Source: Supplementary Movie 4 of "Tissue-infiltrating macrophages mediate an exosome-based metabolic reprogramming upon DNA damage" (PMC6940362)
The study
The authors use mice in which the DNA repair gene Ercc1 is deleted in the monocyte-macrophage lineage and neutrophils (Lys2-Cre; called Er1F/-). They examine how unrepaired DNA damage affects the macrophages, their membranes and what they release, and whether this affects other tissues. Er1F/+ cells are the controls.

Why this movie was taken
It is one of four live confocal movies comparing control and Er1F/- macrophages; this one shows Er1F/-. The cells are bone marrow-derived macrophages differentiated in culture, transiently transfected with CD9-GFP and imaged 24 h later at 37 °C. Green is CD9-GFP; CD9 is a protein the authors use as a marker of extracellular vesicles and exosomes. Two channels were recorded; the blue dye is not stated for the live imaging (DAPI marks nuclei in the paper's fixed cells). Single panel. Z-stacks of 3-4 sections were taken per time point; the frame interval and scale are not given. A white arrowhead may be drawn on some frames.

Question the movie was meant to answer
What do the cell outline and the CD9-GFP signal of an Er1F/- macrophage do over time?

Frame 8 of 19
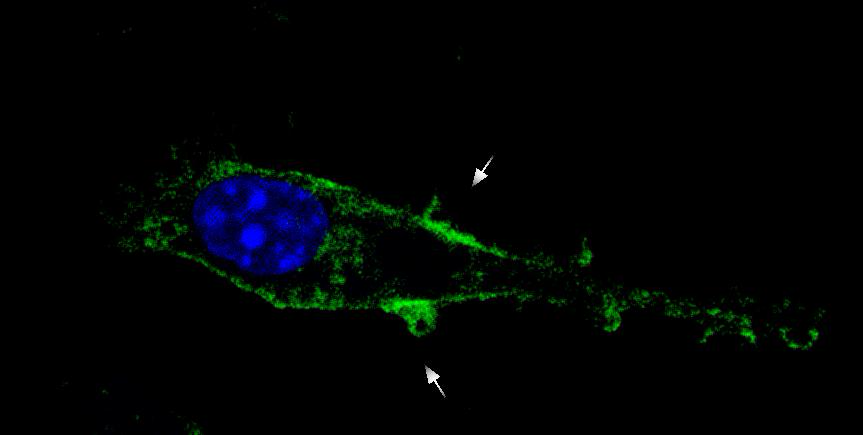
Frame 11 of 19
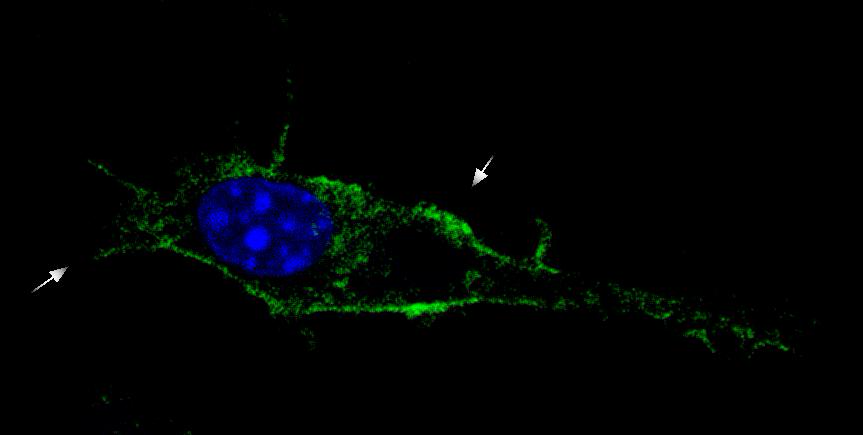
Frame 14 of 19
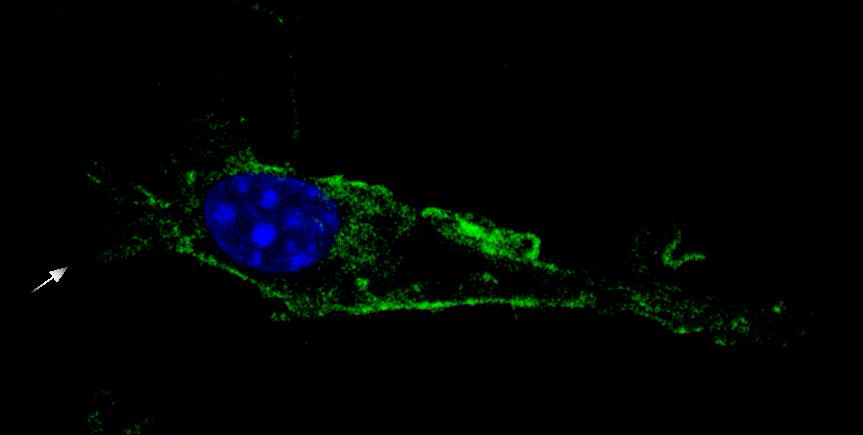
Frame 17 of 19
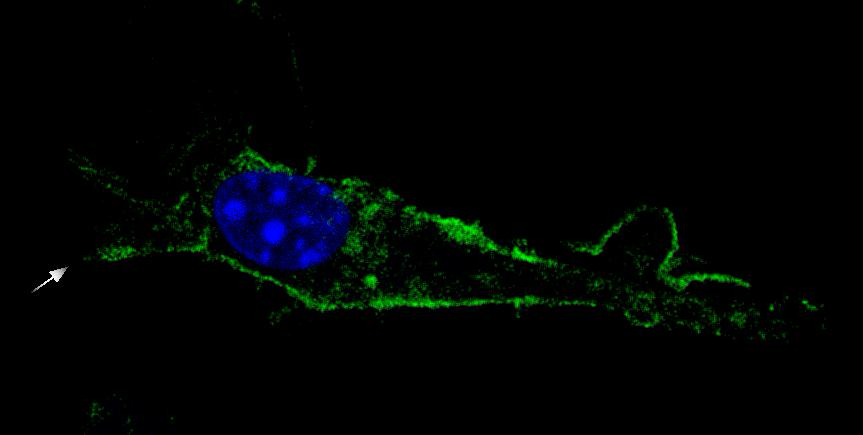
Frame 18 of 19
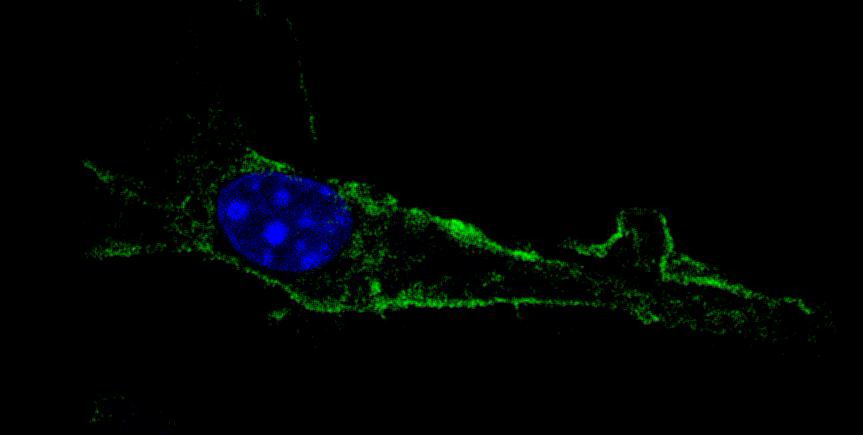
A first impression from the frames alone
CD9-bearing specks stay in place where the flank's corner used to be, as if membrane is left on the substrate while the cell slides past. The lower flank forms an angular corner that stays near one place over about frames 8-12, then shifts toward the thin process through frame 18. From about frame 13 or 14, a faint CD9 speck outside the cell stays almost fixed close to the corner's earlier position. Another faint speck, farther along and outside the flank, also stays fixed over frames 10-12. Fixed material beside a moving margin fits retraction-fibre remnants, a membrane footprint or migrasome-like deposits. Tetraspanin-rich migrasomes form on retraction fibres in other cells. This would be a way of losing CD9 membrane through movement and adhesion rather than exosome secretion. The earlier notes treated the specks only as possible projection ends. A thin connection outside the sections remains possible.

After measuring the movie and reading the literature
A pinned cell corner leaves a fixed speck
In one DNA-repair-deficient macrophage, a corner of the cell held still while the nucleus moved on, then let go, and a small CD9-labelled patch stayed at the spot; it is most likely a still-attached foot of the cell, and nothing shows that membrane was shed.

First, what is missing. Whether membrane was left behind needs a deep stack or TIRF view of the gap, an adhesion marker, and imaging after the cell has gone. None can be run on this flattened movie. The test that could be run, a search for other vacated areas with a persisting speck, went against a general claim: 1 of 9 in this movie, 0 of 14 in the others, 1 of 23 in all.

What is seen is one event. The lower flank's corner stays at x = 274-286 px over frames 3-11 while the nucleus moves 39 px; from frame 12 it lets go and moves to about 320 px. At about 20 s per frame, it is held for nearly three minutes and moves off over about two. Speck A appears at the former corner and stays within 1.5 px over frames 14-18, reaching 6759 units against a maximum of 29 in 1296 control windows.

Speck B is not part of this. It is a radial rod in frames 10-12 beside a steady margin, absent in frames 6-9. A projection passing through the section fits best.

A is most likely a still-attached basal foot or short retraction fibre. It is nearly joined to the margin in frame 14, and its signal fluctuates and ends at its highest. In Movie 3 a thin lamella appears outside the bright outline, so a section can miss the true edge. Against this, nothing bridges the gap in frames 16-18, and a possible focus or gain change weakens the brightness argument. Holding still is also not distinctive: a large projection on the same flank stays at x about 406-422, and both controls have fixed outlying CD9 signals. Adhesion, the hidden link and any shedding are therefore untested. I give true deposition about one in four or less.

The paper uses the movie for emerging pseudopodia. Supp Fig 6E shows this cell but ends at 200 s, before A appears. The nearest paper, PMC6750930, already shows macrophages leaving adherent membrane fragments as protrusions retract, and migrasomes are known in this cell type (PMC10120322, PMC10319857). What remains new is one CD9-GFP patch at one released corner. No claim about Er1F/- cells as a group, or about exosomes, follows.

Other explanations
1. Membrane already detached and left behind (footprint or migrasome-like deposit), A only. For: fixed place, tetraspanin signal, in-plane gap, a known macrophage behaviour. Against: brightness fluctuates and ends highest; no round body on a visible fibre; 1 of 23 vacated areas; the movie ends about 80-100 s after A appears. About 22%.

2. Filopodium or ruffle passing through the section. For A about 20%: another flank projection is also nearly fixed, so a fixed position does not exclude it; against, A lies at the released corner. For B this is the best reading, about 75%: a radial rod that appears beside a steady margin and fades in three frames. An earlier projection at x 305-311 in frames 1-3 moved on to about 318-322 by frames 4-6, so B is not simply that one persisting.

3. Compression or noise: rejected for A in frames 14, 16-18 and B in 10-12; not excluded for A in 13 and 15. About 3%.

4. Stage drift or repeated frames. No repeats (successive correlations 0.66-0.78). Drift has no independent fiducial: neighbouring-cell fragments change shape.

5. Focus change. Nuclear sharpness rises 2.97 to 4.04, so a focus or gain change is possible; it would explain A's changing brightness under either an attached or a detached reading, and weakens the brightness argument.

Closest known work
PMC6750930 (opened), nearest: mouse peritoneal macrophages leave plasma-membrane fragments on the substrate as filopodia and lamellipodia retract; blocking movement abolishes it; focal-adhesion proteins are enriched. Same: adherent macrophage membrane and movement. Differs: ~30 nm particles by SEM with detachment shown; here one optically large CD9-GFP patch, detachment not shown.
PMC10120322 (opened): review; migrasomes form in bone marrow-derived macrophages and are impaired without Tspan9.
PMC10319857 (opened): BMDM migrasomes (TSPAN4) on retraction fibres after Abeta40; LPS and cytokines gave no extra.
PMC9950420 (opened): retraction fibres and migrasomes are tetraspanin-enriched.
PMC8448080 (opened): review of EV shedding from filopodia and retraction fibres; CD9 localises to filopodia.
PMC8289845 (abstract only): CD9 is at the plasma membrane in HeLa and released in EVs.
Left as new: only that a CD9-GFP patch is seen at a released corner in one Er1F/- macrophage. No matching Ercc1 or DNA-damage paper was returned.

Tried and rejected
B as a deposit left by a retreating margin: rejected, the margin did not retreat there. Noise: rejected by null windows. Repeated frames: rejected. Drift fiducial from neighbouring-cell fragments: unusable. Counting isolated blobs: the thresholded cell breaks into pieces, not informative. Minimax tether paths: several ran through background or ended on an unrelated object; only frame 14 and the direct profiles are used. 'Neighbouring projections move while A is fixed', in my first draft: withdrawn, the large projection on this flank stays at x about 406-422. Movie 3 spike as a quantitative comparison: it left the measured window; only the visual lamella is used. Rear of this cell as a second deposit site: no persistent speck in its vacated area; prongs later extend there again.

